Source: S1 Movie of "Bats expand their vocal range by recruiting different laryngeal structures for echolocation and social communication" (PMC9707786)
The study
The authors mount excised larynges of adult Daubenton's bats (Myotis daubentonii) in a setup that blows humidified air through them at controlled pressure, record any sound with a microphone, and film the tissue with a high-speed camera to test what different laryngeal structures do in sound production.

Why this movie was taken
It looks at the ventricular folds, a pair of folds lying above the vocal folds. Individual MD13, larynx used fresh, not frozen; no genetic label or dye. The epiglottis was removed for a clear view and the ventricular folds were brought together with micromanipulators. Bronchial pressure was raised at 1 kPa/s up to 6 kPa and the camera was triggered during the ramp. Single greyscale view under a stereomicroscope; the glottal opening is darker than the ventricular folds around it. The vocal folds below cannot be seen. Filmed at 20,000 frames per second; playback speed and scale are not given. The file opens with a title card, so not every frame is data.

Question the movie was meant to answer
How do the ventricular folds and the glottal opening between them behave when air is driven through the larynx?

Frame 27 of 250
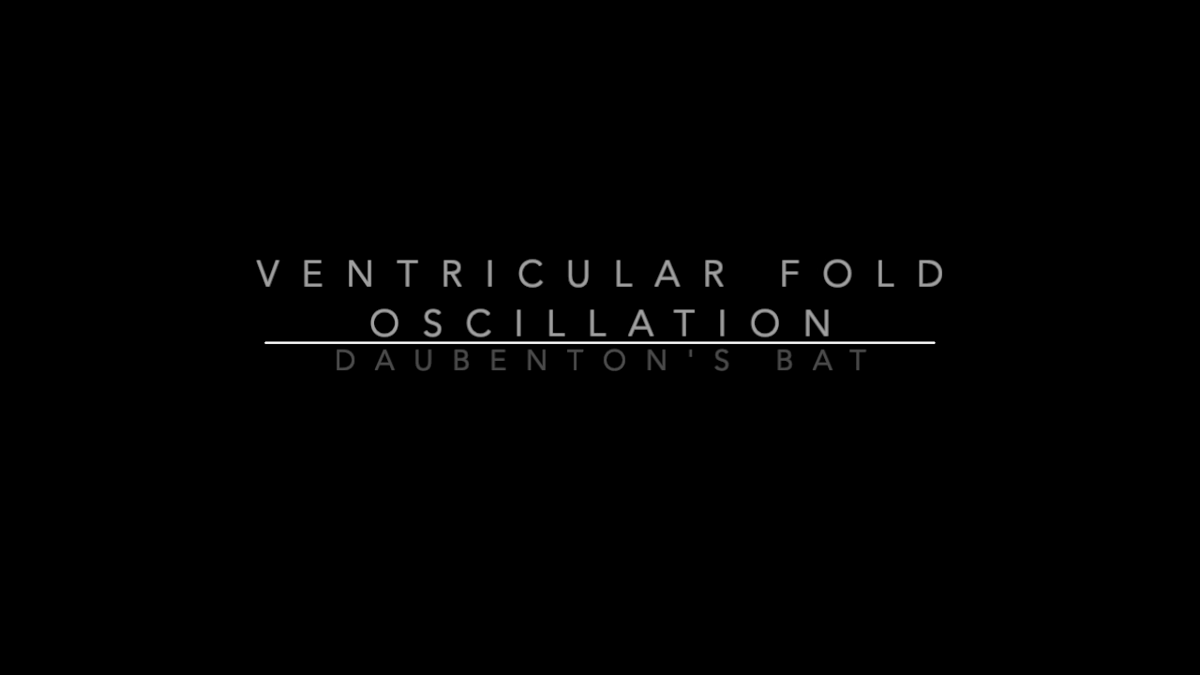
The system is the larynx of a Daubenton's bat, a valve at the top of the airway that also turns breath into sound. Two pairs of tissue folds matter here: the vocal folds, hidden below in this view, and the ventricular folds above them, whose facing edges border the visible opening. In a living bat, expiratory muscles raise the pressure below the larynx while laryngeal muscles set the position and tension of the folds. In mammalian larynges generally, airflow through a narrowed gap can drive tissue into self-sustained vibration: pressure pushes the edges apart, then elastic recoil and changing air pressures bring them back, with no muscle contraction needed for each cycle.

Ventricular folds in many mammals take little part in ordinary voicing. This preparation tests whether they can vibrate when brought together. Micromanipulators stand in for the adducting muscles and the pressure ramp stands in for the breath, so any cyclic motion would have to come from airflow acting on passive tissue.

The state of the larynx is still unknown, because this frame is only a title card. Its words "ventricular fold oscillation" announce the authors' reading, but no fold or opening is visible yet to support it.

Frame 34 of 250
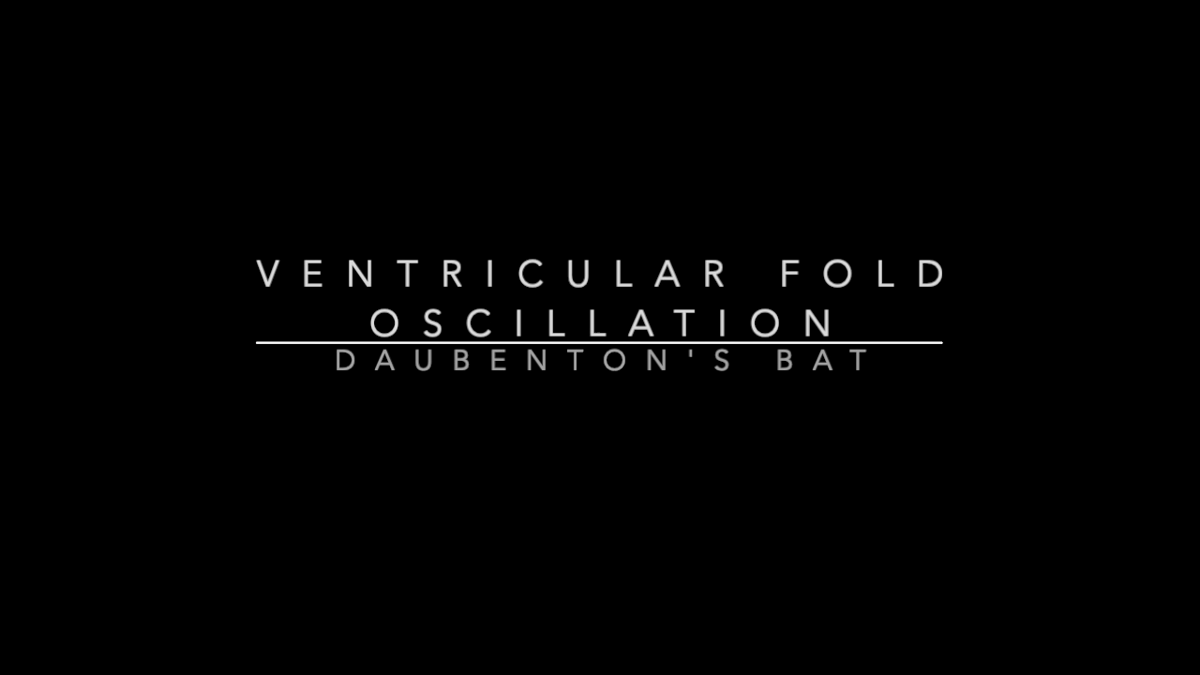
The larynx has still not come into view: the title card is only finishing its fade-in, so this interval says nothing about whether the ventricular folds are apart, touching or moving, or about the pressure below them.

When tissue appears, the useful test will be whether the dark opening between the folds narrows and widens repeatedly, with both fold edges moving toward and away from the midline. Repeated cycles would point to self-sustained, airflow-driven vibration, since no muscle is being activated here. A single widening that holds would instead mean the rising pressure is simply pushing the folds apart. Because the vocal folds lie hidden below, motion of the ventricular folds alone will not show whether the vocal folds are vibrating too, or whether they are driving that motion through the pulsed airflow.

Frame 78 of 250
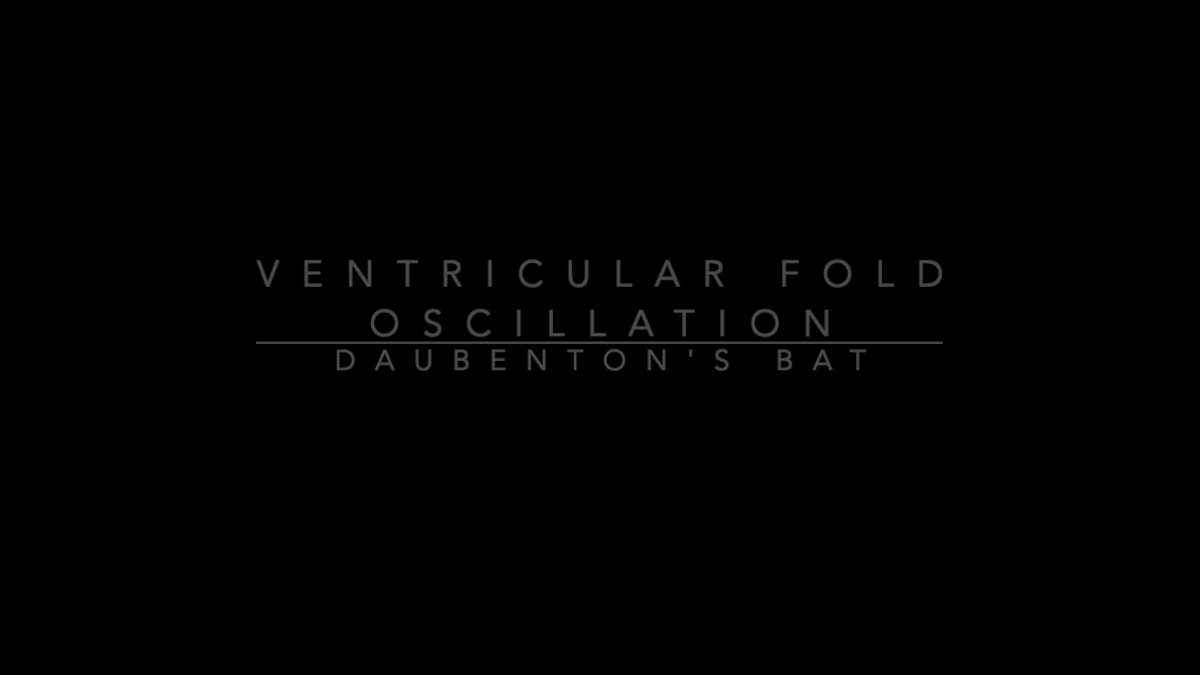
The larynx is still out of view: the title card is only fading out, so the ventricular folds have shown neither a resting position nor any movement, and nothing here bears on whether airflow can drive them.

One thing to hold in mind for the tissue frames is that the camera was triggered during the pressure ramp. At 1 kPa/s, and with 20,000 frames each second, pressure rises by only about 0.05 Pa between consecutive recorded frames, so over a short stretch of footage the folds experience nearly steady driving pressure. If they open and close repeatedly within such a stretch, the rhythm would have to arise from the interaction of airflow with the folds' mass and elasticity, or from pulsed flow coming from the hidden vocal folds, rather than from the ramp itself. The folds may also already be moving when they first appear, in which case the onset of vibration would go unseen.

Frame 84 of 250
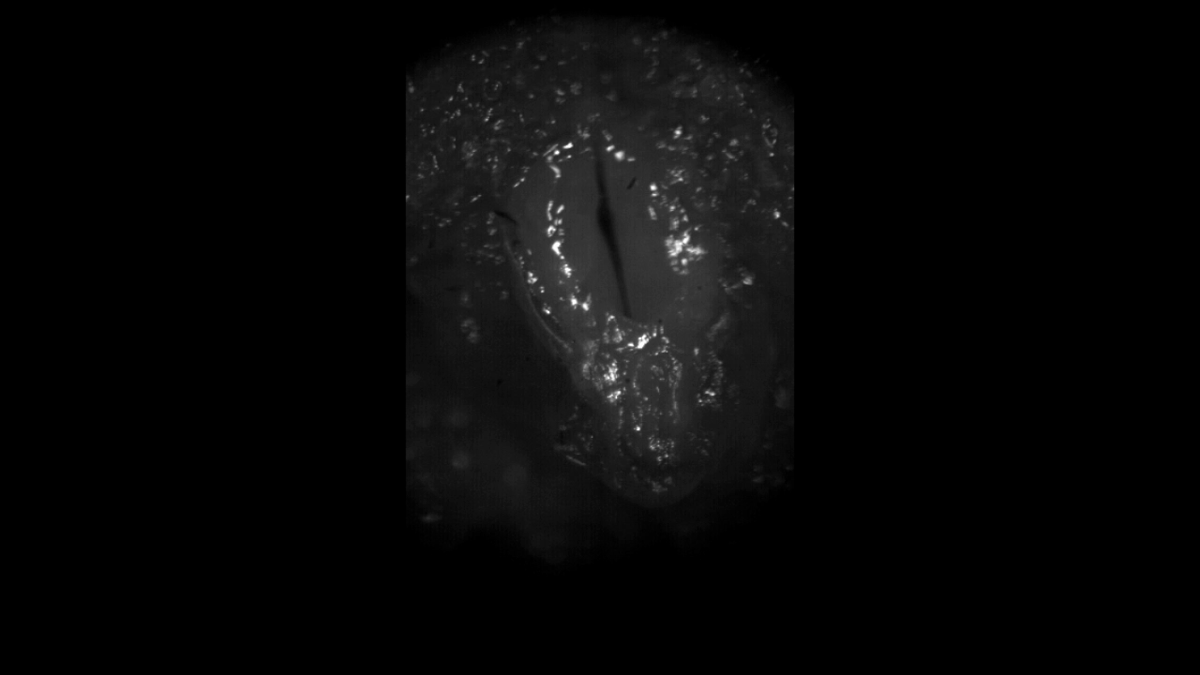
The ventricular folds now come into view, drawn close along the midline so that air leaving the larynx has only a narrow path between them. The opening is a long dark slit, widest near its middle and tapering toward both ends, bordered by two broad, smooth folds. That shape fits soft tissue tethered at both ends, where the middle of each edge is probably freest to move.

A gap this narrow is favourable for airflow-driven vibration: in other larynges, bringing fold edges together strengthens the coupling between moving air and tissue, so less pressure is needed to start oscillation. The folds' wet, glistening surroundings suggest the tissue has stayed hydrated, which in vocal folds generally helps keep it pliable.

This is the first tissue frame, so it cannot show whether the slit is a resting gap set by the micromanipulators or one moment in a vibration cycle already under way.

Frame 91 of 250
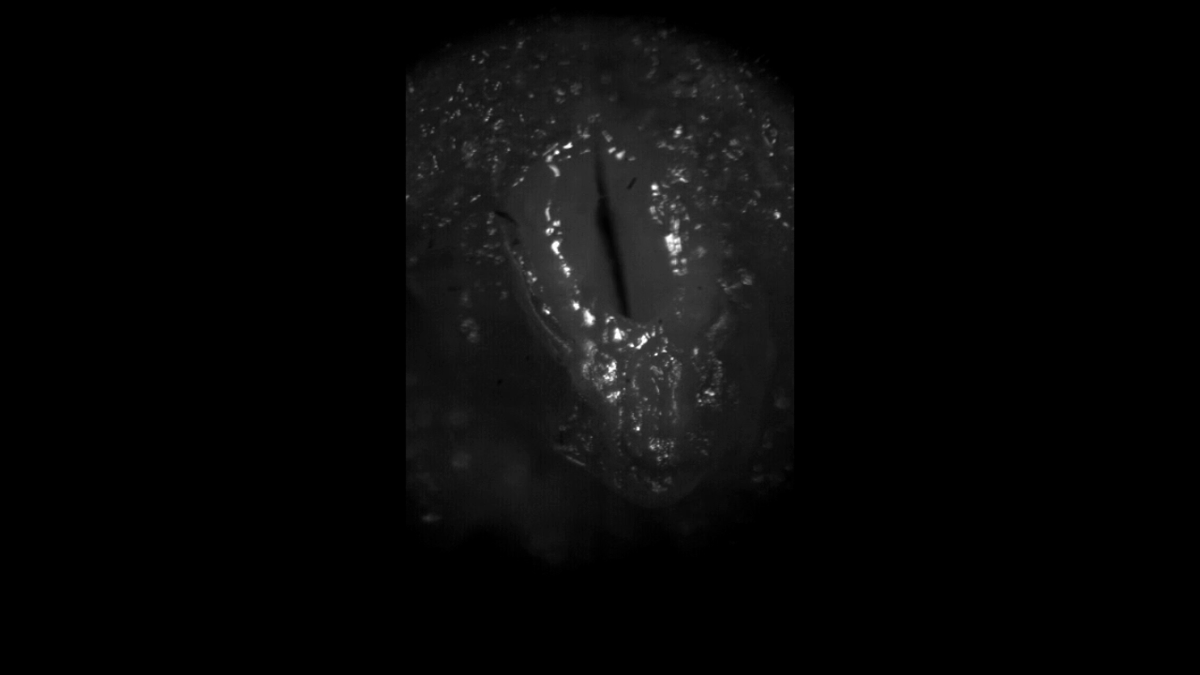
The ventricular folds are moving: they part, then swing back toward the midline, so air probably passes through a gap that changes width from moment to moment. The slit broadens to its widest about midway through the interval, then narrows again without closing. Pressure that only rises would not be expected to bring the edges back together, so this reversal favours vibration over simple pushing apart. Probably air pressure drives the folds outward, then elastic recoil and falling pressure in the gap return them.

The folds do not move as rigid plates. The gap first broadens around its upper-middle part, and the lower half stays wider than it began even as the whole narrows, hinting at a lag along the edge. Shifting glints on the flanks show the wet surface tilting, so the motion involves the bodies of the folds too.

One opening and partial closing does not establish a rhythm, nor exclude driving by the hidden vocal folds.

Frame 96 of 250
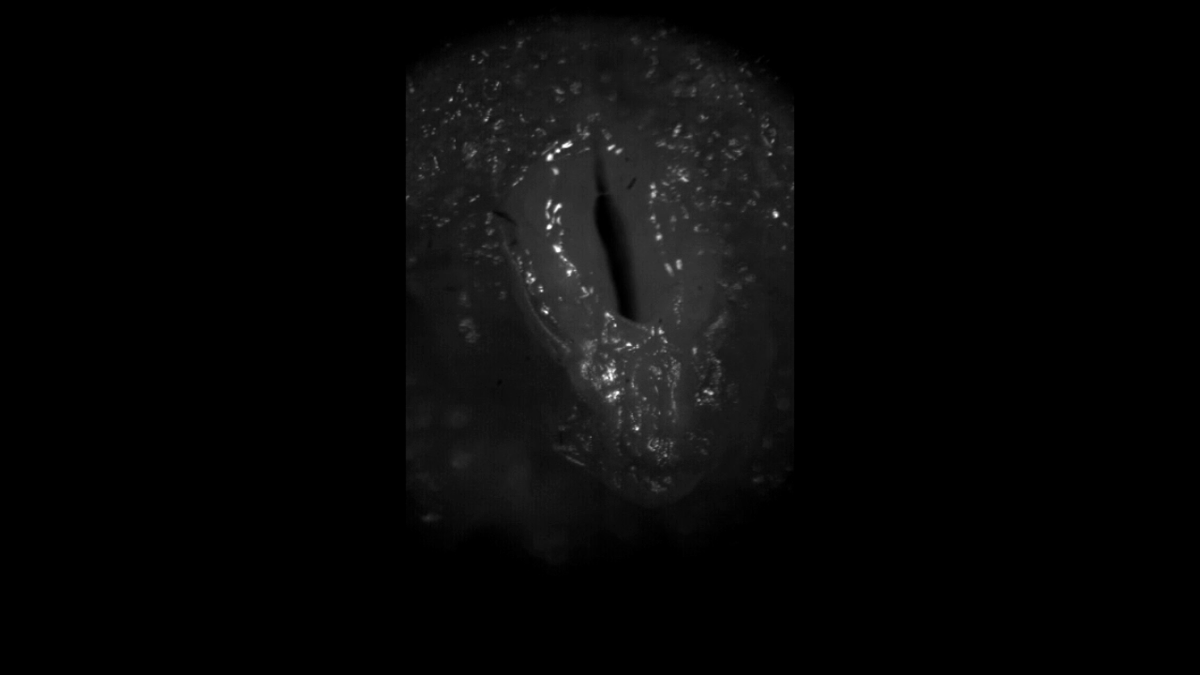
The ventricular folds complete their closing swing and then part again, so they now show a repeating cycle, which is what self-sustained vibration predicts. The edges draw together until the lower half of the gap is only a thin line, without a clear seal along its full length, then spring apart to a wide opening. The pressure ramp alone would not produce this reversal; probably recoil closes the folds and airflow through the narrowed gap re-energises them.

The folds again open first in their upper-middle part, and the lower end follows, so the lag along the edge suggested earlier recurs. Uneven tension, thickness or manipulator contact could cause it.

Successive widest openings lie roughly eight frames apart in the file, but the motion takes a double step at every fifth frame, so the file probably leaves out every sixth recorded frame. A cycle would then last nine to ten recorded frames, or about 2.1 kHz. Driving by pulsed flow from the hidden vocal folds remains possible.

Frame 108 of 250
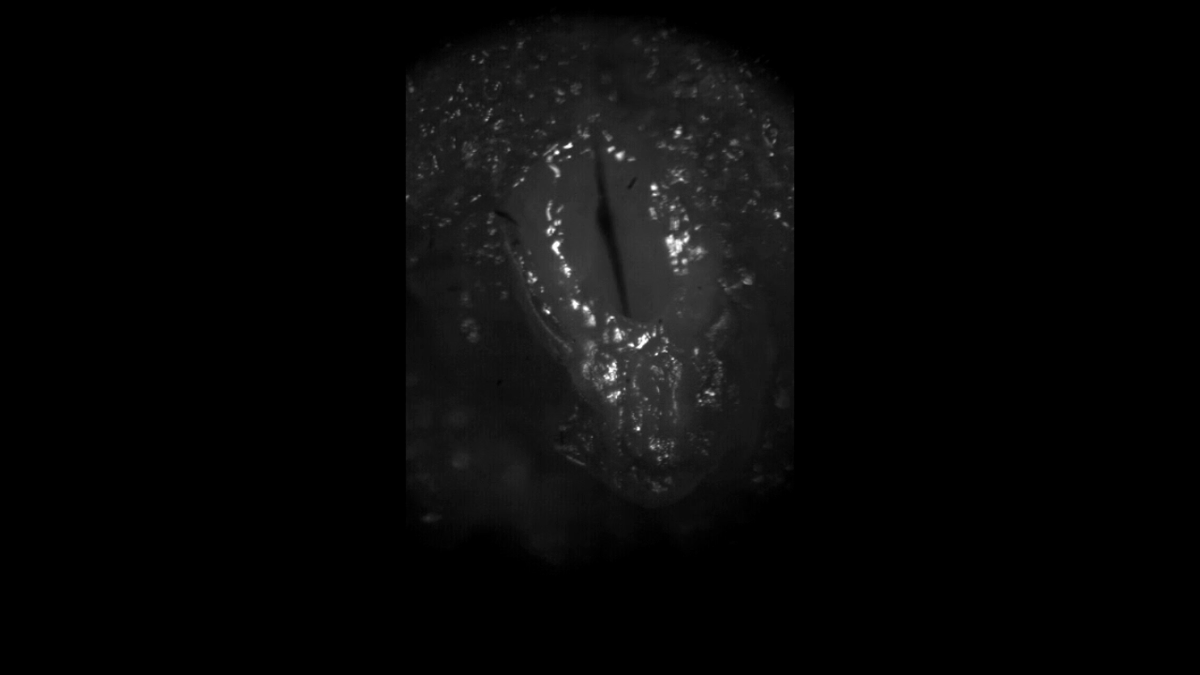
The ventricular folds keep vibrating steadily: they narrow the gap, part and return to a thin slit, with no sign that rising pressure is holding them open. Nearly the same wide shape recurs after about eight frames in the file, or nine to ten recorded frames once the omitted ones are counted, again about 2.1 kHz. The echolocation search calls of this species sweep from about 90 down to 35 kHz (PMC2664374), so this rate lies far below them and closer to low-pitched social sounds.

Opening and closing take similar times, but the edges follow different paths. They peel apart from the upper-middle part downward, whereas on closing the lower part stays open and the gap narrows into a more even slit. This lag runs along the edge. In vocal folds, the lag known to let airflow feed in energy runs through the depth of the fold instead (PMC9533394), and one view from above does not show that directly.

The surrounding larynx stays almost still, so the motion belongs to the folds. A dark line remains at the narrowest moments seen, leaving full closure unproven, and pulsed flow from the hidden vocal folds still possible as the driver.

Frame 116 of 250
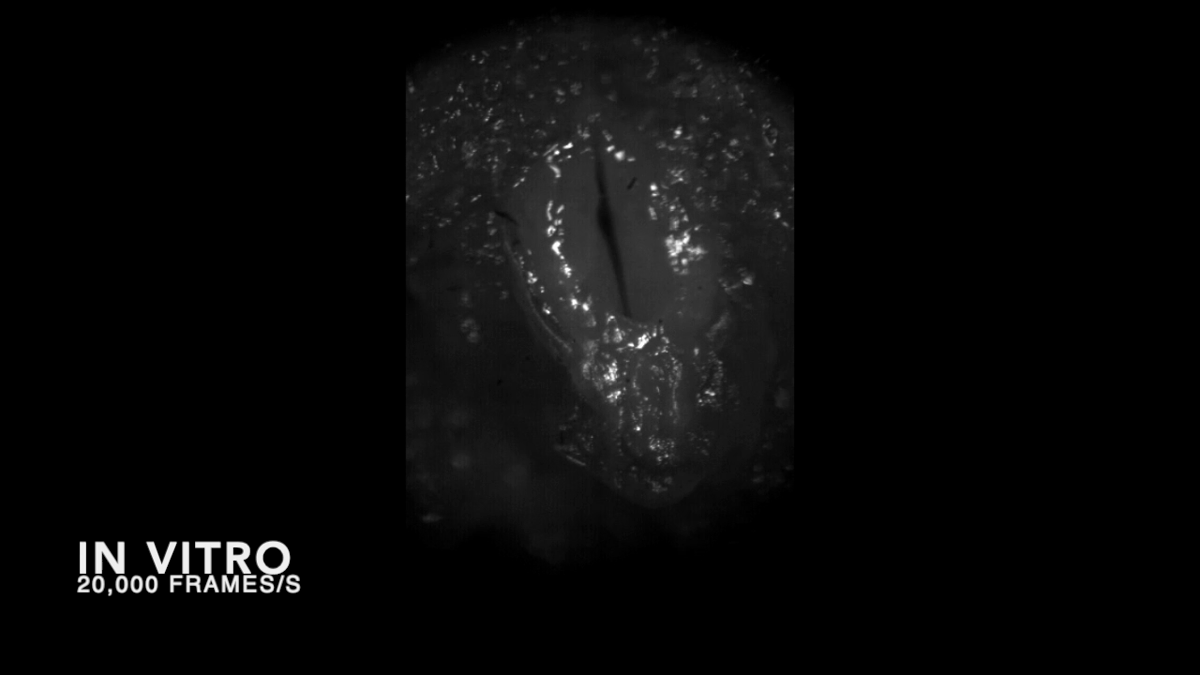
The ventricular folds go through almost one more full vibration cycle and end close to where they began, so the tissue appears to have settled into a steady oscillation. The edges part from a thin slit, reach their widest a little past halfway through, then swing in to their narrowest. By the end the upper-middle part is at its turning point while the lower half is still closing. Even the wet-surface glints on the flanks return to nearly the same pattern, so the bodies of the folds repeat their motion as well as the edges.

That near-repeat over the interval again fits about 2.1 kHz. Such a steady cycle suggests that airflow is replacing, each time, the energy the tissue loses to viscosity.

Opening and closing are about equally long, roughly 0.24 ms each, which suggests a smooth, nearly symmetrical swing rather than an abrupt slamming shut. The upper-middle stretch keeps roughly half its widest breadth even at its narrowest moment, with a dark floor, so complete closure is not seen there.

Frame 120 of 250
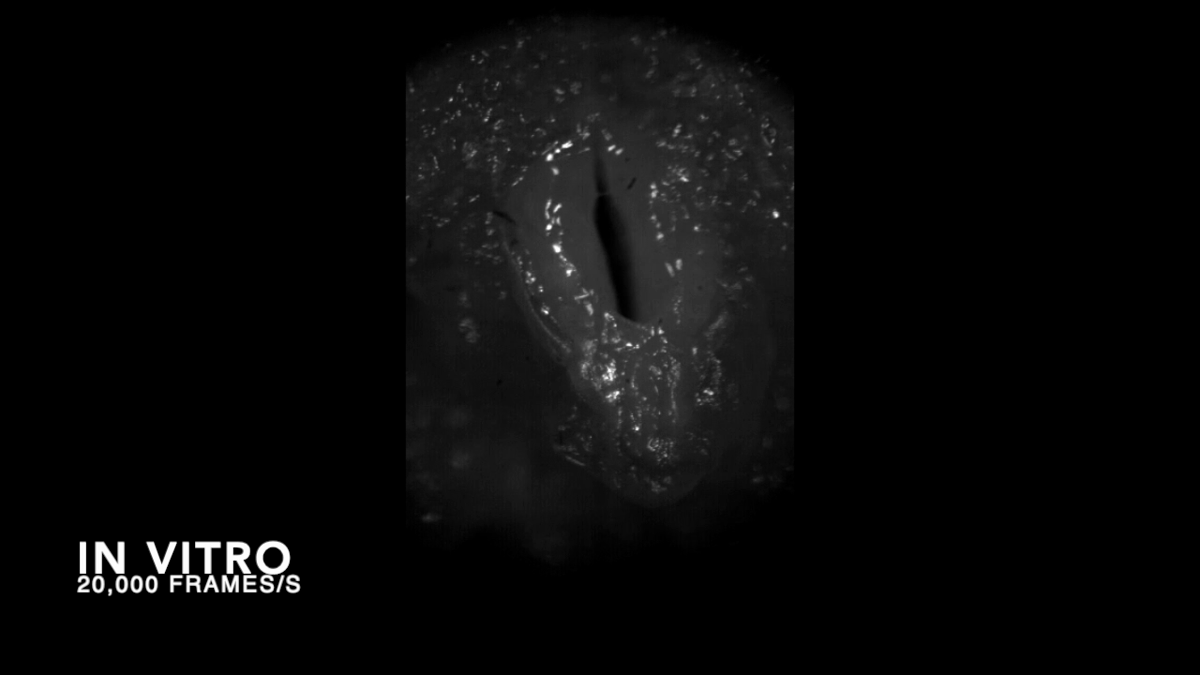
The ventricular folds go through the opening half of another cycle, and their edges again move out of step along their length. The lower half is still closing, slightly narrower one frame in, while the upper-middle part holds and then parts first. The lower end follows shortly after, and the whole gap is broad by the end. The narrowest moment therefore comes slightly later for the lower half.

Most of the parting takes three to four recorded frames, 0.15 to 0.20 ms, probably as air pressure overcomes the inward swing.

The two folds do not move equally: in the upper-middle part one edge travels about twice as far as the other, and the glints on its flank fade most as the surface tilts. That edge also reaches its outer limit while the lower edge of the opposite fold is still moving outward. Unequal tension or manipulator contact could explain this, although a slightly tilted view of vertical motion could add to it. The gap's upper end barely widens beyond a thin line crossing it, perhaps a mucus strand or tissue edge, so mainly the longer part below appears to vibrate.

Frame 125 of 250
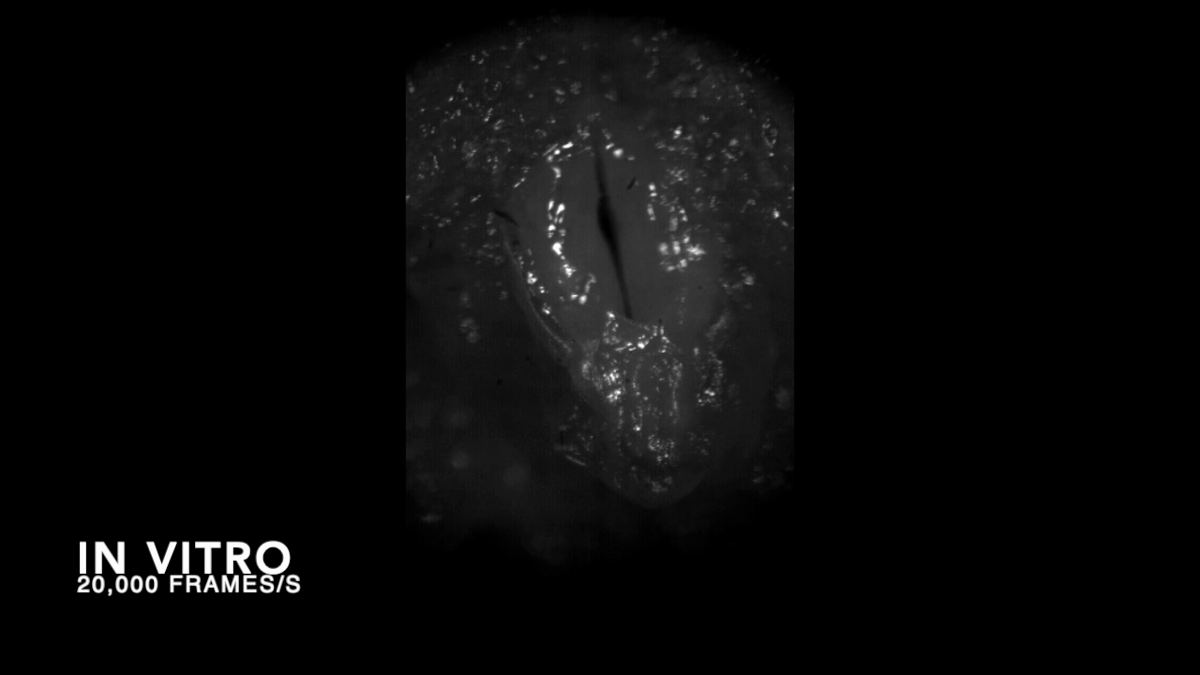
The ventricular folds swing back toward the midline, and their next opening begins before the closing is finished. The gap stays wide for about one frame because one edge has already turned inward while the opposite lower edge is still moving out. Most of the gap then narrows over the next three frames, and by the end the upper-middle edges are parting again while the lower half is still a thin line. The lower half trails only slightly, and the turnaround again fits about 2.1 kHz.

Glints that faded from one flank during opening return strongly as the gap narrows, so that fold's body probably tilts back with its edge.

Two lags are therefore visible from above: one along the edges and one between the two folds. Neither is the lag through the depth of the fold that feeds energy into vibrating vocal folds, and this view shows that only indirectly. If the persistent dark line is a true gap rather than a groove, the folds modulate airflow without fully stopping it.

